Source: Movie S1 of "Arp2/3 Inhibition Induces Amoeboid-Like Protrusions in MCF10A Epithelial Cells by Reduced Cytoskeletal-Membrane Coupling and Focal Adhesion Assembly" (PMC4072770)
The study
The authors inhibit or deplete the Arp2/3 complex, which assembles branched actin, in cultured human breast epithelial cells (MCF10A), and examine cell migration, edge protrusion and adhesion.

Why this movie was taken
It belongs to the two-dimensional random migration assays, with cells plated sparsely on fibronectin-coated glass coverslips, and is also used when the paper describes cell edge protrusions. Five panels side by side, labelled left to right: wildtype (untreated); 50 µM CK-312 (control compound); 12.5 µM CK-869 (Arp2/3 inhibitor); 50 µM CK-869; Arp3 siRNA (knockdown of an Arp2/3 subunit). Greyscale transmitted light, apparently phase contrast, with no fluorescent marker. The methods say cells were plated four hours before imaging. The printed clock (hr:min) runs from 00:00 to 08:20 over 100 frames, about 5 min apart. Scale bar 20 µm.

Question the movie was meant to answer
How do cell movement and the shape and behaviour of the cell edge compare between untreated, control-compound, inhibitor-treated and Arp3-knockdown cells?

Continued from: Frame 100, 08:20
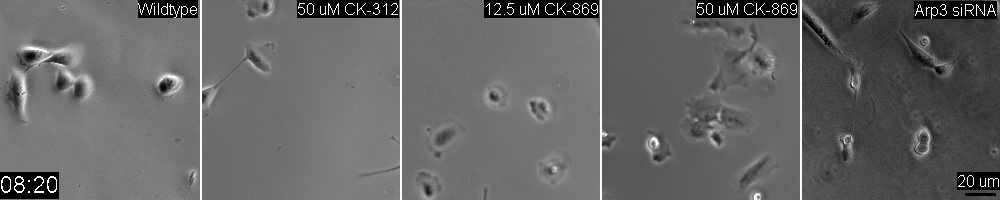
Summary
In these MCF10A cells, Arp2/3-built branched actin normally supports broad protrusion, while adhesions grip fibronectin and myosin pulls the rear along. The movie shows edges and cell bodies; actin, adhesions and forces are inferred. Untreated cells repeatedly coupled ruffled fans to travel: the first lone cell crawled broadside from 01:00 and covered about 20 µm between 01:20 and 02:05, and a second, freed from the row by 02:10, covered about 35 µm between 04:25 and 05:30. Neighbours formed and broke contacts as they repolarised. CK-312 cells kept mostly smooth fans; a thread between two of them parted by 01:05, and each tracked cell ended 35–40 µm away after eight hours. At 12.5 µM CK-869, cells stayed rounded or formed frayed discs, with small displacements. At 50 µM, ragged sheets spread and collapsed from 00:55 to 08:20, mostly over nearly stationary bodies. Arp3-depleted cells were mostly tapered, yet some made short-lived sheets (00:25, 02:15–03:10, 05:45–06:15). Division was clear in one untreated cell and probable in depleted ones.

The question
The movie answers partly. Impaired Arp2/3 did not abolish protrusion, but changed its form and stability: smooth or ruffled fans in untreated and CK-312 cells, ragged, cycling margins with CK-869, and tapered processes with brief toothed sheets after Arp3 depletion. For movement, two free untreated cells averaged roughly 20–30 µm per hour, tracked CK-312 cells 5–7, three cells at 12.5 µM CK-869 3–4, three at 50 µM under 1 to about 5, the highest being a rounding cell with almost no net travel, and three Arp3-depleted cells 4–6. One depleted spindle cell was faster, covering about 30 µm in two hours. The edge comparison is the clearer one. Controls in CK-312 moved far more slowly than free untreated cells, so slow movement cannot be credited to Arp2/3 inhibition alone. Cells are few and contacts tether some. CK-869 is also reported to spare Arp3B complexes and to affect microtubules (PMC11316031), so agreement with knockdown matters.

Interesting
First, untreated daughters spread smooth fans apart (08:10–08:15), whereas the probable Arp3-depleted daughters formed a tapered chain that snapped apart by 08:20. Branched actin may help post-mitotic respreading and separation. Confidence is low to moderate, with one pair each. Test: label chromatin and actin, time many divisions, and rescue with siRNA-resistant Arp3.

Second, at 50 µM CK-869 the same cells repeatedly spread and collapsed (upper cell 00:50–02:30; lower-left cell throughout, its footprint swinging between about 250 and 440 µm² with peaks near 07:00 and 07:45). Without a branched network, sheets may start but not be stabilised. The cycling is clear; its cause is uncertain. In a companion movie, CK-869 cells still protrude with SMIFH2 or blebbistatin, so neither formins nor myosin seem essential for the protrusion itself. Test: measure collapse frequency under those drugs, image paxillin, and wash out the inhibitor.

Third, after the lamellar cell met its neighbour, that neighbour lost its ruffle there and spread a lamella away (03:35–04:20), suggesting contact inhibition of locomotion despite a persistent junction. Confidence is moderate, from one encounter. Test: score many collisions with Rac and E-cadherin reporters, with and without E-cadherin blocking.

